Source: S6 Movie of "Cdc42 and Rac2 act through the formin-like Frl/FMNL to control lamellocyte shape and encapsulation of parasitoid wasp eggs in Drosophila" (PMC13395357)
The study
Lamellocytes are very large, flat Drosophila blood cells that appear after parasitoid wasp infection and take part in enclosing the wasp egg. The authors use live imaging, atomic force microscopy and lamellocyte-targeted RNAi to study their actin cytoskeleton, shape and function.

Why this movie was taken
It is part of the basic description, with no knockdown or drug. A wasp egg/larva (Leptopilina boulardi) with attached blood cells was dissected from an infested second-instar fly larva and filmed ex vivo in culture medium by spinning disk microscopy. Tep4-Gal4, used as a lamellocyte driver, expresses Lifeact-GFP (green), which labels F-actin; brightness can reflect reporter amount as well as F-actin. Three panels show the same field: merge (left), Lifeact-GFP (middle), brightfield (right). The large elongated object is the wasp egg/larva. The printed clock runs from 00:00 to 12:00 h:min over 145 frames, about 5 min apart if evenly spaced. Scale bar 10 µm.

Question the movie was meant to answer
How do the shape and F-actin of lamellocytes on a wasp egg behave over several hours?

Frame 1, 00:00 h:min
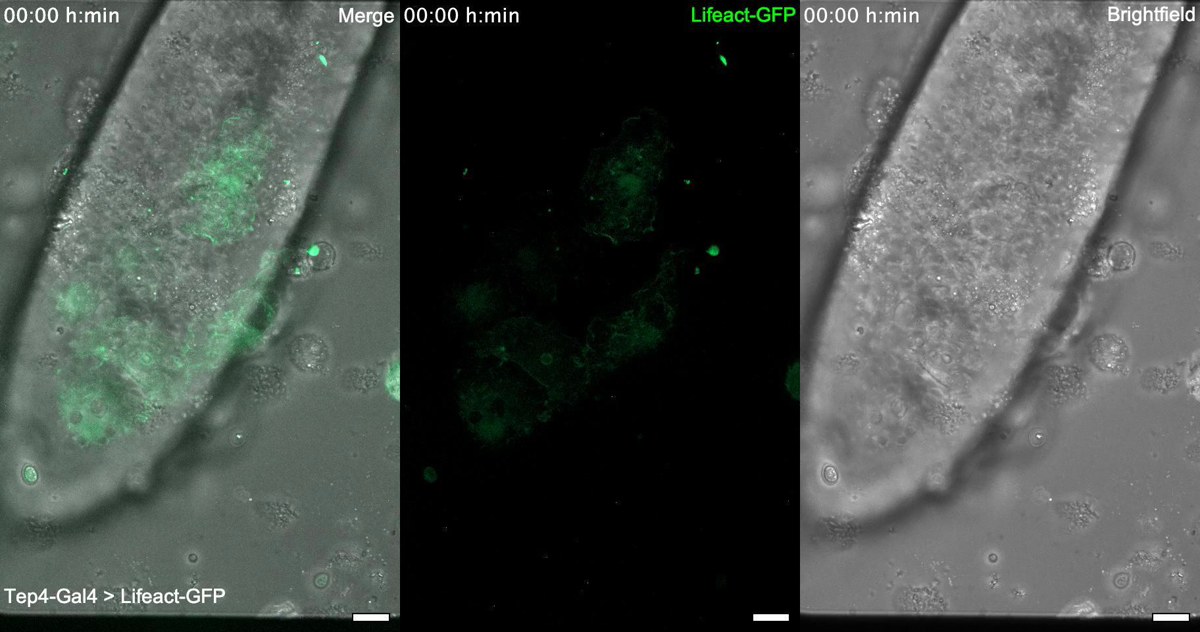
Lamellocytes have begun to wrap a wasp egg or larva too large for any single blood cell to engulf. In the fly, plasmatocytes are known to settle on such an intruder first. Lamellocytes then adhere, flatten and overlap into a multilayered capsule that is sealed and usually melanised. A cell this thin and wide needs an actin cytoskeleton to spread, hold its shape and grip its neighbours. Lifeact-GFP lets us ask whether that F-actin is static or keeps remodelling over twelve hours outside the host.

At the start, encapsulation is partial. One labelled cell, roughly 20 by 35 µm, lies spread by itself on the parasitoid's flank, while several others form a patch nearer the tip, leaving much of the surface without labelled cells. Their F-actin is a faint, fine meshwork with brighter stretches at some edges, and a thin straight line where two cells appear to meet or overlap. The diffuse brighter centres are probably thicker cell bodies around the nucleus, where more reporter lies in the light path. One cell holds a small actin-lined ring, perhaps a vesicle or an actin structure of another kind. Granular, mostly unlabelled cells nearby are probably plasmatocytes. I see no obvious melanin.

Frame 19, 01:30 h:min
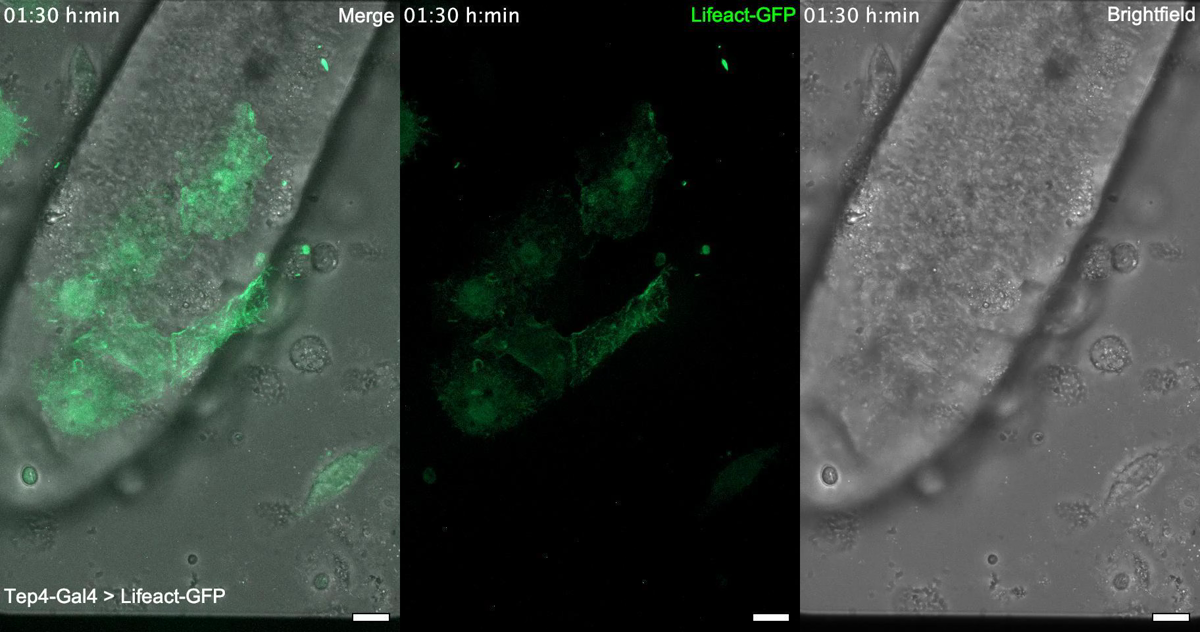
The lamellocytes are remodelling their actin edges in place, reshaping rather than migrating. The isolated cell keeps its position and length but becomes angular, drawing out a narrow end late in the interval, and short F-actin spikes stud its margin. In the patch, the flank cell tightens into a strip with a strong F-actin border, meeting its smooth-looking neighbour at a bright line. Its concave inner edge suggests an actin bundle under tension between adhesion sites, as in other spread cells, though force is not measured here. The small ring seen at first, about 3 µm across, lies in that smooth neighbour and is gone by about 00:30. Similar rings then flash up in the cell nearest the tip, at about 00:40 and again from 01:15, fitting short-lived actin coats on vesicles.

Labelled area now links the patch toward the isolated cell, where a faint cell with a spiky rim has become clear. Lifeact-GFP also rises across most attached cells; this could mean more F-actin, more reporter or cells settling into focus, so spreading is not proven. A spindle-shaped labelled cell, probably a lamellocyte, turns in the nearby medium without joining the capsule. Melanin is still not obvious.

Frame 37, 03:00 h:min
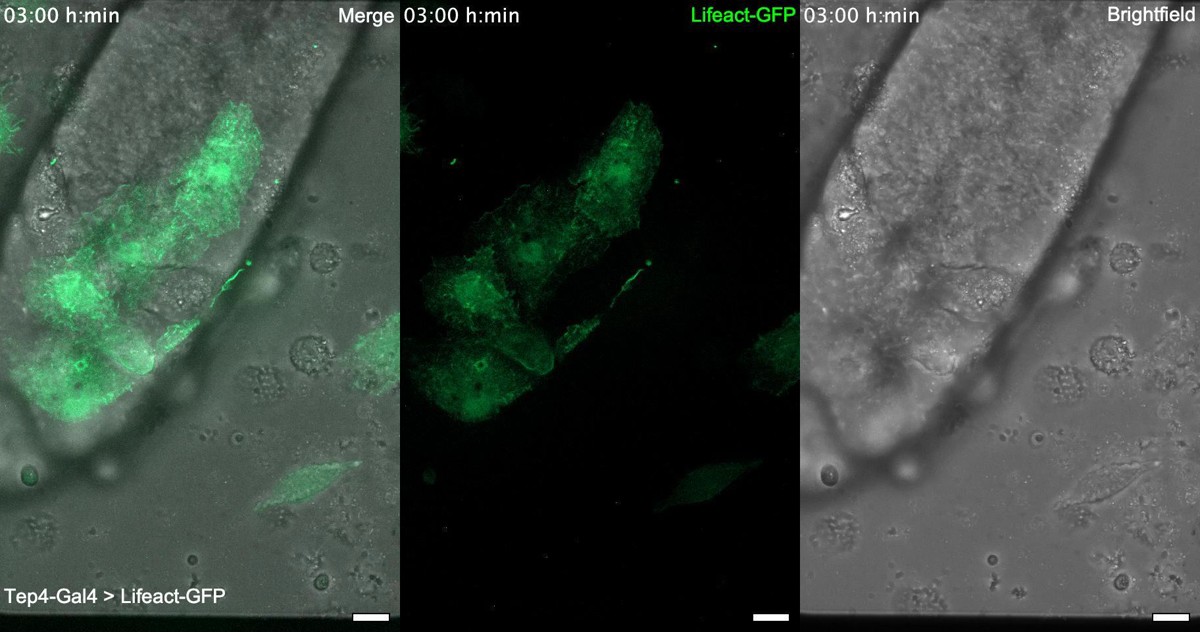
The lamellocyte layer is being rearranged both by its own spreading and by movement of the parasitoid beneath it. The isolated lamellocyte, narrow until about 02:00, broadens again. Its faint neighbour extends a spiky, ruffled margin until the two meet or overlap by 03:00. Actin polymerisation at these edges probably drives the spreading. Deeper in the patch, the two central cell bodies part along a narrow cleft around 02:40, beneath a bright arched F-actin ridge.

Meanwhile the flank cell narrows from a strip to a thread, keeping a thin F-actin strand toward its far end. Its fastest narrowing, about 02:00–02:20, coincides with an abrupt sideways shift of the parasitoid: both of its outlines move the same way by roughly 5 µm or more, while debris around it stays still. The flank therefore probably rolled partly out of focus, and contractile retraction need not explain the loss. The smooth cell beside it trades its bright junction for a rounded F-actin rim, as if it were starting to round up.

Lifeact-GFP rises again in the patch, with the same ambiguity as before, and a small actin ring persists in the cell nearest the tip. Melanin remains unapparent.

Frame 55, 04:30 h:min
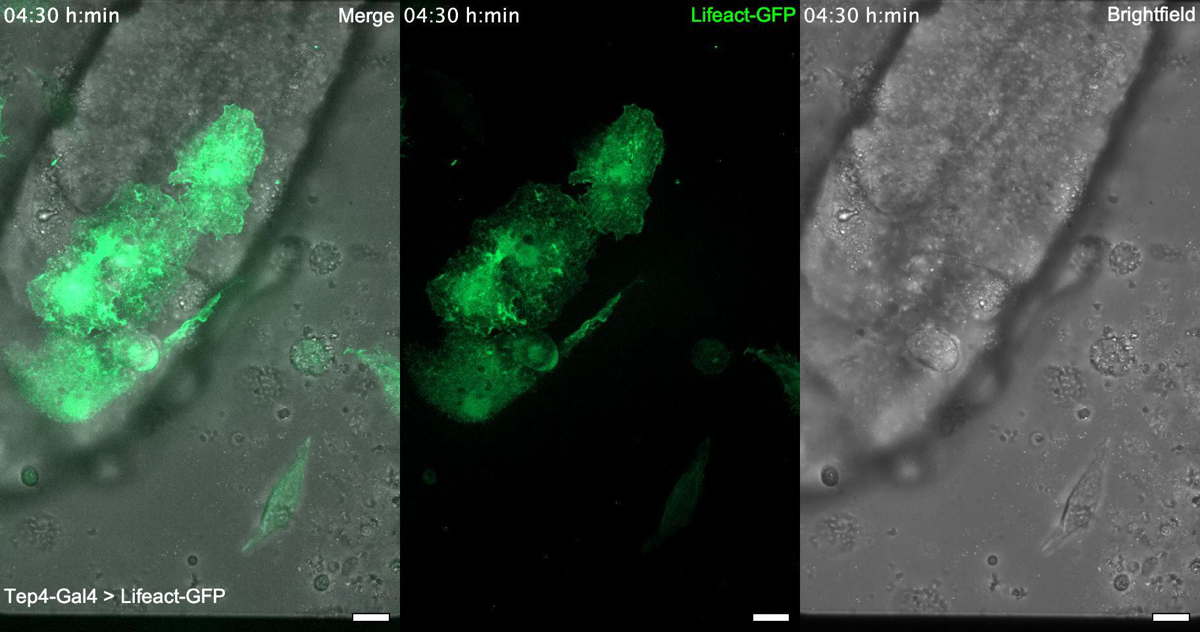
The lamellocytes are now concentrating F-actin into ridges and ruffled edges, and the sheet they had just closed is partly pulling apart. The broad overlap between the formerly isolated cell and its neighbour shrinks from about 03:15 to a narrow bridge. By 04:15 a cleft lies beside it, edged with bright F-actin, and both margins become lobed. Retraction against remaining adhesions probably explains this. Contact here is therefore reversible, not a stable seal.

The smooth cell between the tip cell and the flank cell fails to hold its flat shape. Spread since the start, it draws in step by step until by 04:30 it is nearly round, with a bright F-actin crescent on one side and a distinct refractile outline in brightfield. Loss of adhesion, preparation for division or the onset of death could each make it round up.

Deeper in the patch, coarse F-actin ridges build between two cell bodies, strongest by 04:30, perhaps where cells fold or overlap. This patterned rise favours real actin reorganisation, though a granular round cell in the medium also gains faint Lifeact-GFP, so reporter expression may be rising too. The flank cell persists as a tapered strip. Melanin remains unapparent.

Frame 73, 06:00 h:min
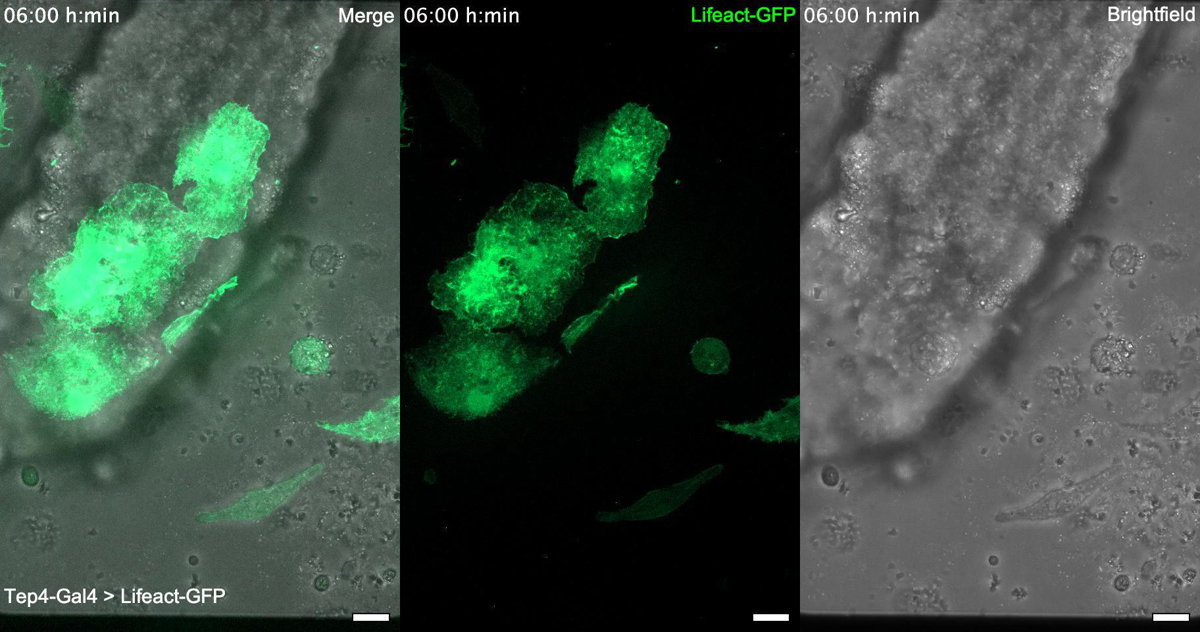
One lamellocyte is lost from the layer while the others keep switching between retracting and respreading. The smooth cell completes its rounding into a sphere about 15 µm across by 04:45, then loses its Lifeact-GFP within a single five-minute step just before 05:00. Its granular round body stays in place in brightfield, so it has neither detached nor drifted out of focus. Membrane rupture at cell death is the likeliest cause; no daughter cells appear, as division would require. A dark gap in label remains there.

By 05:00 the two central cell bodies have drawn apart, opening an F-actin-edged cleft where the coarse ridges stood. By 05:15 most of it has closed, and the patch's ragged margin toward the formerly isolated cell has become a broad, smooth-rimmed sheet, probably by branched-actin-driven spreading. A small hole reopens between the central cells around 05:45, and the notch beside the bridge persists.

The flank cell thins, then from 05:30 pushes lobes onto the parasitoid's face, with lengthwise F-actin bundles; its outer edge stays still, so this respreading is real. The parasitoid's tip withdraws toward the patch after about 05:10.

Lifeact-GFP also rises in the granular round cell, strengthening the case for reporter accumulation. Off the parasitoid, a labelled cell extends a spiky process, so protrusion does not require the wasp surface.

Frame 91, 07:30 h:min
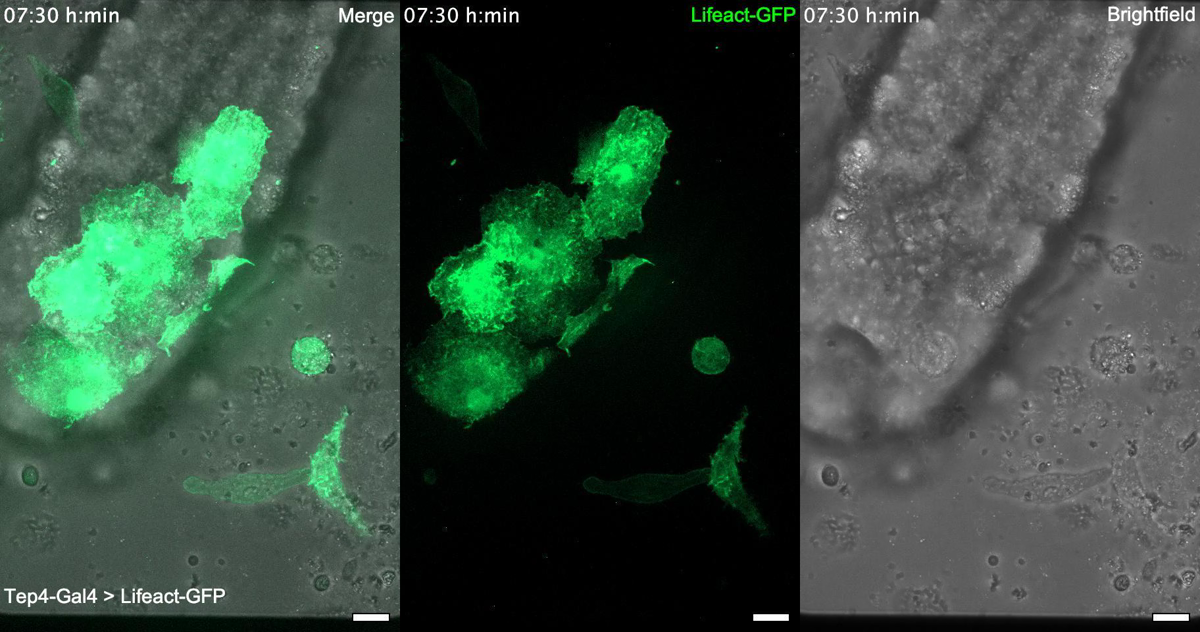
Lamellocytes continue to remodel while anchored, and the contacts between them keep cycling rather than maturing into a seal. Around 06:15 the brightest central cell throws up thick F-actin ridges beside a cleft. By 06:45 its ruffled margin appears to spread over its neighbour, covering the cleft, but a hole reopens by 07:00 and persists. Alternating actin-driven protrusion and contraction probably explains this.

The flank cell thins to about 06:30, then respreads, quickest after 07:00, into a fan-ended strip with concave, F-actin-rich edges, as expected of tension between adhesions.

Off the parasitoid, the spiky lamellocyte changes from triangular to elongated, then to a pivoting crescent, and meets the tapering end of the fainter spindle cell by 07:30. The granular round cell brightens without spreading, so reporter level alone does not predict shape.

A curved dark shadow develops near the parasitoid's tip; movement or folding seems likelier than melanin.

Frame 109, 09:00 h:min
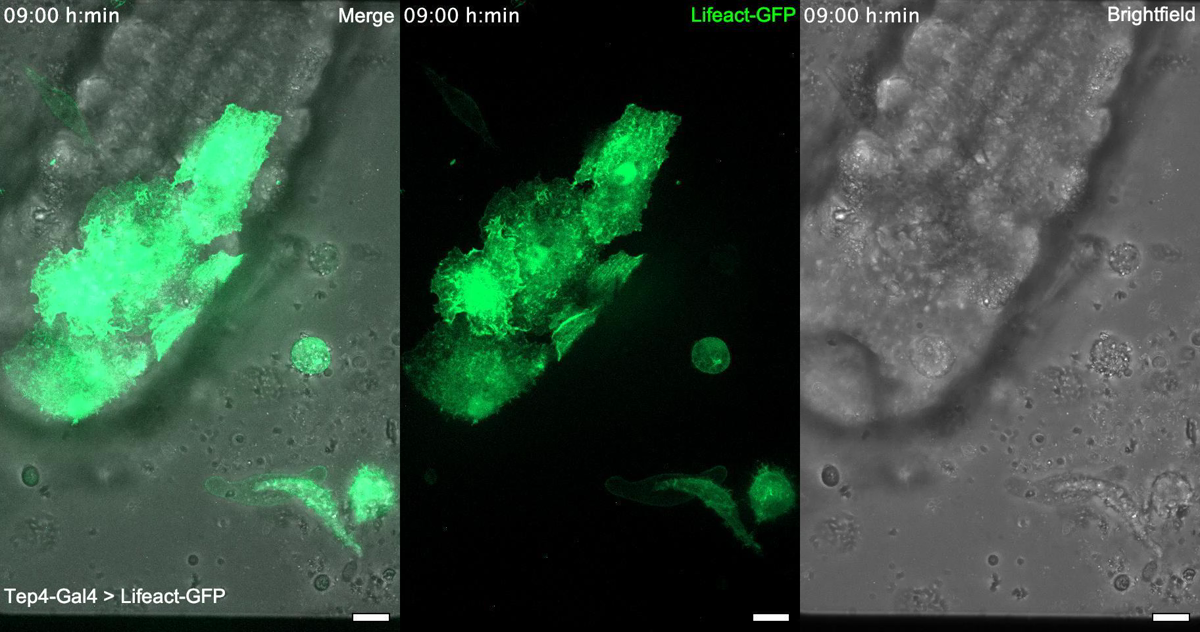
The lamellocytes regain cover over the gap between the two central cells only after it has opened twice, so the layer is not settling. The hole becomes an F-actin-edged cleft around 08:05–08:10 and shrinks to small openings by 08:20. It then reopens as a wide, smooth-edged hole at 08:35–08:45, beside a thick F-actin ridge. By 09:00 the brightest cell has thrown a ruffled, F-actin-rich lobe across it. Alternating contraction and protrusion at the same contact probably drives the cycle.

The flank cell alternately widens and narrows, ending as two broad lobes joined by a waist. Parallel F-actin bundles in the lower lobe resemble stress fibres, probably bearing tension between adhesions. Two abutting cells could look similar.

Off the parasitoid, the crescent lamellocyte collapses to a narrow spindle between 07:45 and 08:00, then curves over its fainter partner. Virulence factors of this wasp species are linked to a change from round, flat lamellocytes to bipolar ones (PMC6653201), a possible reason for these spindle shapes, though untested here. A rounded, spiky labelled cell appears beside them by 08:15, too abruptly for differentiation; it probably drifted in. It becomes more angular by 09:00, perhaps starting to spread.

The shadow near the tip resolves into the border of a rounded bulge, further favouring a shape change over melanin.

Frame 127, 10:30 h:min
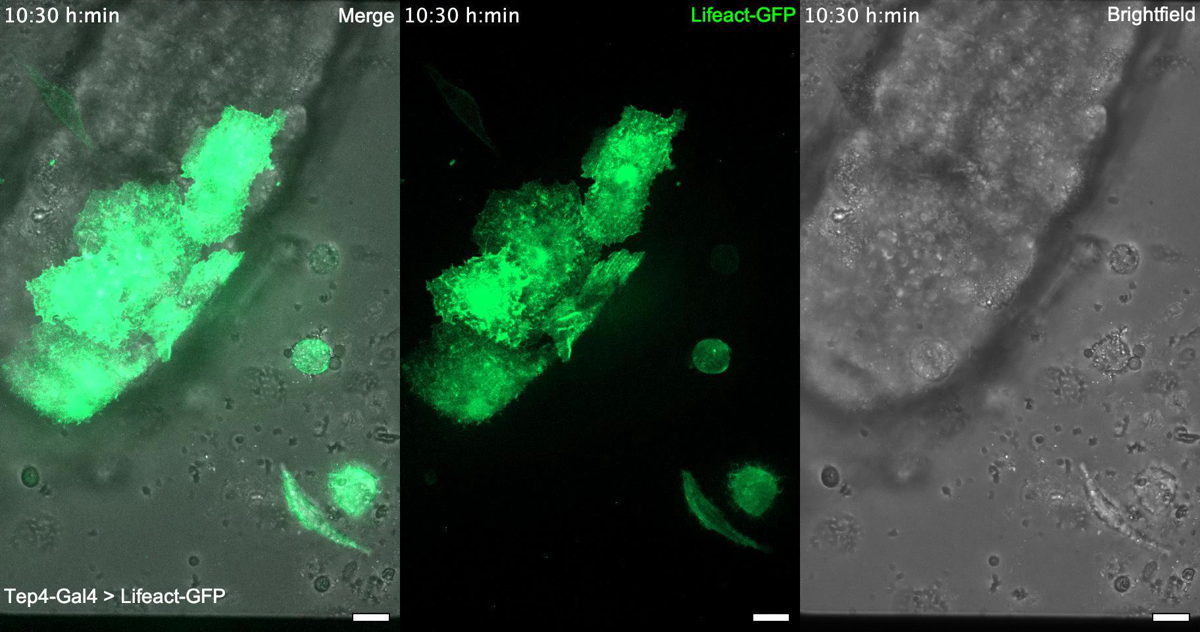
The lamellocytes stay anchored while remodelling, even as the parasitoid beneath them changes shape. The brightest cell spreads its ruffled rim toward the tip cell, largely covering the gap between them by 09:30. Its other side rebuilds F-actin ridges, and a small hole at the central contact, present from about 09:40, is widest around 10:00. By 10:15 a long F-actin-rich projection stands there, gone by 10:30 as the hole closes. The neighbour ends with a broad, rounded margin, consistent with renewed spreading.

The flank cell's lower lobe narrows onto thick, branching F-actin bundles, then partly widens, fitting contraction between adhesions.

Off the parasitoid, the faint partner, already little more than a ghostly outline, loses its label between about 09:35 and 09:50. Its contour breaks up into granules in brightfield, so it has probably died rather than moved away. The crescent lamellocyte that lay over it becomes a sharp, reoriented spindle by 10:15, perhaps released from that contact. The spiky cell rounds up, so my suggestion that it was starting to spread is not supported.

The tip bulge flattens and is largely gone by 10:15, confirming deformation or movement rather than melanin. Labelled cells barely shift, so they probably grip an outer layer while the contents move.

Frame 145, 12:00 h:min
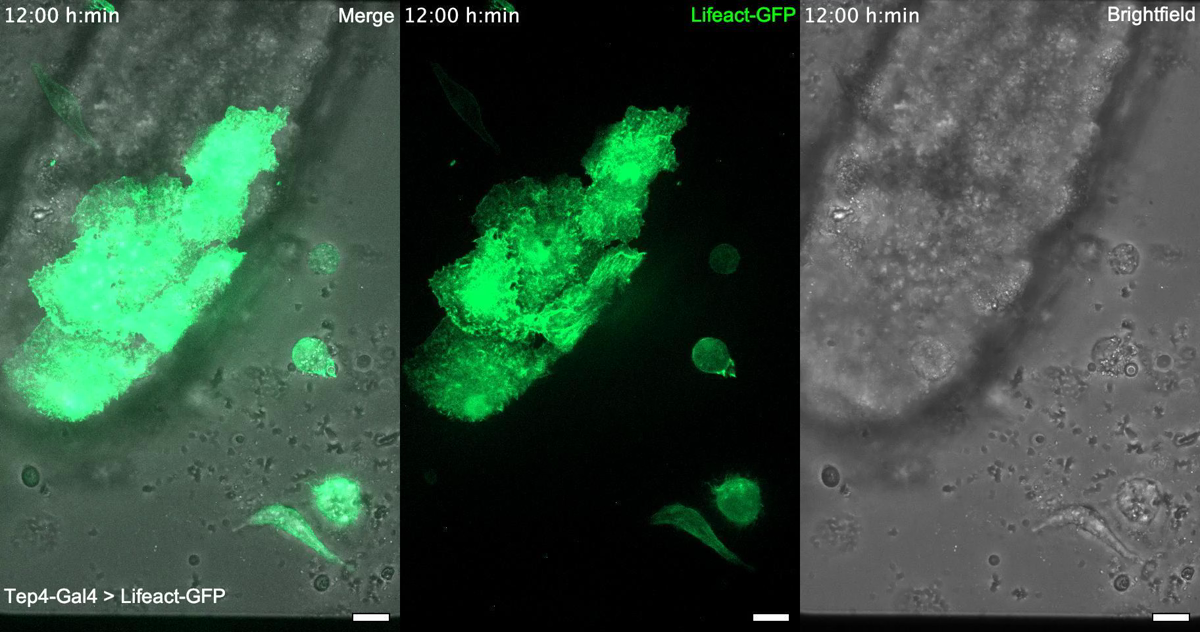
The lamellocytes end the twelve hours still anchored and still remodelling their actin, with tighter contacts but no evident seal. The flank cell's lower lobe narrows until about 11:00, then refans by 11:15 along thick F-actin bundles. By 12:00 it lies against the brightest cell as a nearly continuous strip, probably through renewed adhesion and spreading. The central contact opens again around 11:00, partly fills, and still has small holes at 11:45. The brightest cell then gathers its ragged lower ruffles into a smoother F-actin rim facing the tip cell, perhaps a contractile edge bundle. The notch beside the formerly isolated cell also narrows as the sheets meet.

Off the parasitoid, the spindle lamellocyte broadens at its middle but keeps tapered ends. The granular round cell, long unspread, gains a pointed, F-actin-rich protrusion by 12:00, perhaps around attached debris.

Melanin remains unapparent. Here, lamellocytes hold position through continual local reshaping; whether capsule completion requires host factors absent from culture is untested.

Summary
Lamellocytes wall off parasitoids too large to engulf by flattening over them, gripping the surface and one another. Here most labelled cells held much the same positions for twelve hours while their actin edges and contacts kept remodelling. At 00:00 they were faint and covered only part of the wasp. By 03:00 the isolated cell had met a neighbour, but by 04:30 their overlap had shrunk to a bridge beside a cleft. One smooth lamellocyte in the patch rounded up between about 02:00 and 04:45, then lost its Lifeact-GFP just before 05:00 while its body stayed in place, so it probably died. The central cells parted and rejoined repeatedly (about 02:40, 05:00, 07:00–08:15, 08:40, 10:00 and after 11:00). The flank cell dwindled to a thread by 03:00, largely as the parasitoid shifted sideways around 02:10, then respread from 05:30, ending as a broad strip with thick F-actin bundles against the brightest cell. Alternating actin-driven protrusion and contraction between adhesions probably explains the remodelling. The parasitoid's tip withdrew by some 30 µm, fastest after about 05:10, and bulged between about 07:00 and 10:15. Contacts were tighter at 12:00, but I saw no complete capsule or obvious melanin.

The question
The movie answers this partly. It shows clearly that lamellocytes on a wasp can stay anchored for hours while changing shape over minutes, and that their F-actin reorganises among meshwork, ruffles, ridges, rims and bundles. The best evidence is the central contact, which opens and closes within 10–20 minutes (05:00–05:15, 08:35–09:00), and the flank cell's respreading after 05:30 while its outer edge stays still. Its earlier thinning is weaker evidence, because the parasitoid moved then. It does not show that total F-actin rises: Lifeact-GFP brightens greatly from 00:00 to 12:00, but also in unspread round cells, so reporter accumulation probably contributes. Parasitoid movement, focus, hidden surfaces, unlabelled cells and a single parasitoid ex vivo limit conclusions about coverage or typical behaviour.

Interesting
1. Granular round cells gain Lifeact-GFP without flattening: one from about 04:30, another faintly by 12:00. Plasmatocytes, known to convert into lamellocytes on the wasp egg (PMC4945071), may be switching on the driver before changing shape. Confidence is low; uptake of labelled debris could look similar. Lineage tracing with plasmatocyte and lamellocyte markers would test it.

2. The flank cell repeatedly narrows and respreads, with lengthwise F-actin bundles by 06:00 and thick ones by 12:00. These may be stress fibres responding to surface curvature or to parasitoid movement. I am confident of the bundles, but unsure of tension or its cause. Myosin II imaging, laser cutting and comparison on curved, inert beads would help.

3. Contacts reopen repeatedly, and two labelled cells are lost: the smooth one on the wasp just before 05:00 and a faint spindle beside it by 09:50. Wasp virulence factors, which make lamellocytes bipolar (PMC6653201), missing haemolymph factors or culture stress could each contribute. Reopening and loss of label are clear; death is likely, its cause a guess. A membrane-permeability dye, septate-junction markers, added haemolymph and avirulent wasps would separate these.

